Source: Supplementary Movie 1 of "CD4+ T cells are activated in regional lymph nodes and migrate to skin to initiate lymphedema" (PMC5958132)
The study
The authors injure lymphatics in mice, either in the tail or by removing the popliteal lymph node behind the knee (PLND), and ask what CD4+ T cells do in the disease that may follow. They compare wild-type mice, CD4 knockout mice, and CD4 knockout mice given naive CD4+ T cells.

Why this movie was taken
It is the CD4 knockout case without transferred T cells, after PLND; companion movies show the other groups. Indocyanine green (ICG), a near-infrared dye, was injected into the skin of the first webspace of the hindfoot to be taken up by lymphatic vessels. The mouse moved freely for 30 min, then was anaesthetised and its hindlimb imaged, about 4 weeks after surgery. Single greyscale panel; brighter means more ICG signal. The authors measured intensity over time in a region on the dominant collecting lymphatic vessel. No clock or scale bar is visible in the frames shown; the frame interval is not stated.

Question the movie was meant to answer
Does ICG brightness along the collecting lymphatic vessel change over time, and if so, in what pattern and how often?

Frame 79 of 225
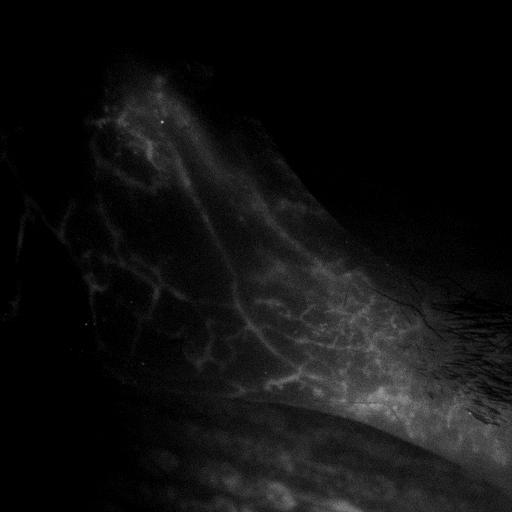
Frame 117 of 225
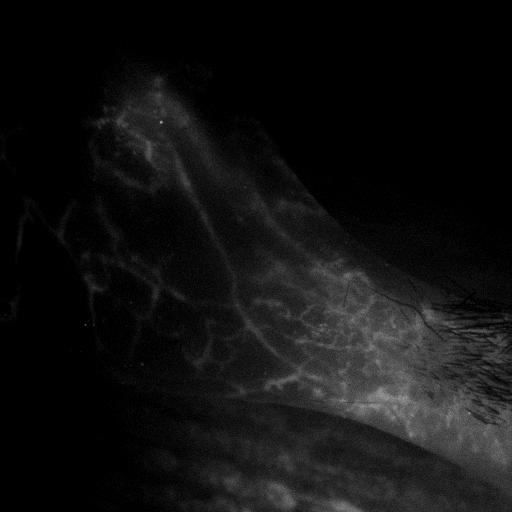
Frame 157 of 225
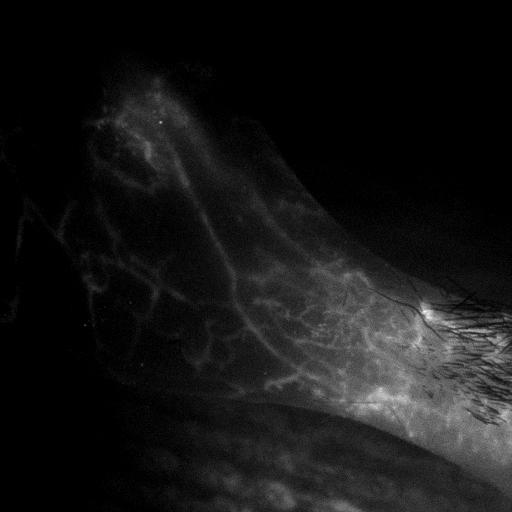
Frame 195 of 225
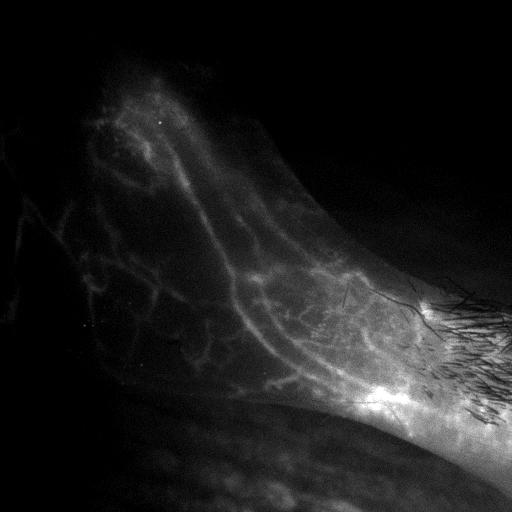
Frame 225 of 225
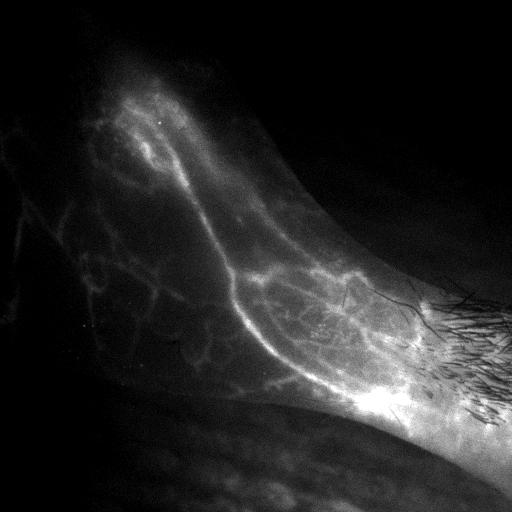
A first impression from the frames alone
The hairline patch may be a pumping segment that ejects into the edge vessel. Seen: the patch brightens in discrete blocks separated by brief dark gaps in the kymograph. In frames 193 and 225 it is dimmer than in the preceding sampled frames, and the edge vessel just proximal to it is brighter. Frame 141 shows a similar bright edge streak. Inference: reciprocal change at neighbouring sites would mean that the patch is a contractile collector segment or valve-bounded chamber passing lymph proximally, and not simply a pool of dermal dye. The notes record the pulses but not this handoff. Only a few frames are sampled, so the pairing could be chance.

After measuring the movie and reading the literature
Ankle lymph patch empties as next vessel fills
In one mouse leg, a bright lymph patch at the ankle hairline dimmed 17 times, and in 13 of these the vessel segment just up the leg peaked in the same or next frame, as expected if one lymphatic chamber empties into the next, although the direction of flow was not proved.

What could not be tested comes first. The movie does not resolve vessel diameter, valves or moving particles, and there is no sham animal, so contraction of the patch and net direction of flow are inferences. Following the edge vessel further up the leg found no pulse beyond about (345,267).

Lymph collectors work as chains of small hearts: a segment fills, squeezes and passes its load on (established; restated in PMC12148206). The first reader suspected that a bright hairline patch does this. From about frame 115 the patch brightens over several frames and dims abruptly, about every six frames. In 13 of 17 dips the edge vessel peaks in the same or next frame, against about a third by shuffling. The raw correlation is -0.48 at zero lag and -0.40 with the vessel one frame later. A kymograph shows a sharp sign change between the two sites. Skin stays flat, and hair and limb move far too little to account for it. The observation is real in this animal, and a static dye pool is very unlikely.

Several measurements limit the reading. Four of 17 dips are unpaired. The second half alone is not significant in raw traces (p=0.11), and near frames 186-187 both sites are bright. The raw lag order favours the patch emptying first, but after background subtraction the two lag directions are equal. A neighbouring loop one frame earlier predicts the edge vessel better than the patch does, and the loop and a distant junction also dim at patch dips. The patch is therefore at most one of several inlets, and back-and-forth exchange is not excluded. I put handoff toward the knee at about 60%.

A reciprocal event of the same sort appears in 1 of 3 other movies: in the iNOS knockout the collector drops 8-11% in single frames while vessels near the popliteal site rise 5-6%. The AT movie shows none; the wild-type movie is confounded by slow motion.

The source paper measured one region on the dominant collector and reports frequency only; its supplementary figure gives stills and orientation. The nearest paper opened, PMC4149501, already shows collateral routes and recovered contraction after the same surgery. What remains new is the frame-by-frame timing at one site in one leg: ordinary physiology, unreported here, useful mainly as a reminder that one region of interest misses other pumping routes.

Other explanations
1. Two-way sloshing or reflux between P and E through a leaky valve: about 20%. For: P re-brightens as E fades; correlations at +/-3 frames are near-symmetric, and at +/-1 frame are equal after background subtraction. Against: raw lag asymmetry (-0.40 vs -0.14), fast fall of P. Not excluded.
2. Segments sharing a rhythm in antiphase, or wider coordination with the loop, without exchange between P and E: about 15%. For: L1 and J also dim at P dips; L2 predicts E; exceptions. Against: 13 of 17 pairing beats shuffled intervals; sharp boundary.
3. Hair, limb or lamp artefact: about 3%. Hair shift correlates with P and E (+0.38, -0.38) but is far too small; a lamp or focus change would have one sign.
4. Static dermal pool: about 2%. It should not lose ~17% within two frames and refill, 17 times.
5. Chance pairing from sampled frames: rejected for frames 116-225 as a whole, not for 176-225 alone in raw traces (p=0.11).

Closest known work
Nearest by model: PMC4149501 (opened): NIRF/ICG after popliteal node removal in mice; collateral routes persist to 4 weeks, afferent contraction frequency recovers by 13 days, early retrograde flow at day 2. Same surgery, dye and ROI traces. The passages read do not analyse timing between neighbouring segments.

Nearest by mechanism: PMC12148206 (opened): lymphangion cycle with rapid ejection through the outflow valve and slower refilling, variable entrainment of neighbours; rat mesentery ex vivo.

Also opened: PMC5147819 (model of neighbour synchronisation by arriving lymph), PMC3744037 (ICG packets in rat tail), PMC5935665 (hindlimb lymphatic anatomy). Abstract only: PMC10692214 (three-lymphangion timing model).

Left as new: only the frame-by-frame reciprocal timing of this hairline patch and edge vessel in one CD4 knockout leg after node removal.

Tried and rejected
Local-background subtraction: raises |r| but may import P glow and removes the lag asymmetry, so raw values lead. Hairy-skin covariate: r falls to -0.26, probably over-corrected. Tracing E proximally: no pulse past about (345,267). Order of E1 and E2: peak at lag 0, unresolved. Movie 3 antiphase search: strong negatives before registration, then slow bands, probably motion. Conversion to seconds not attempted: frame interval not stated. Summed grey lost by P (~5,100) and gained by E (~4,400) is not used as evidence of volume transfer, because both are peak-minus-trough measures in arbitrary boxes.

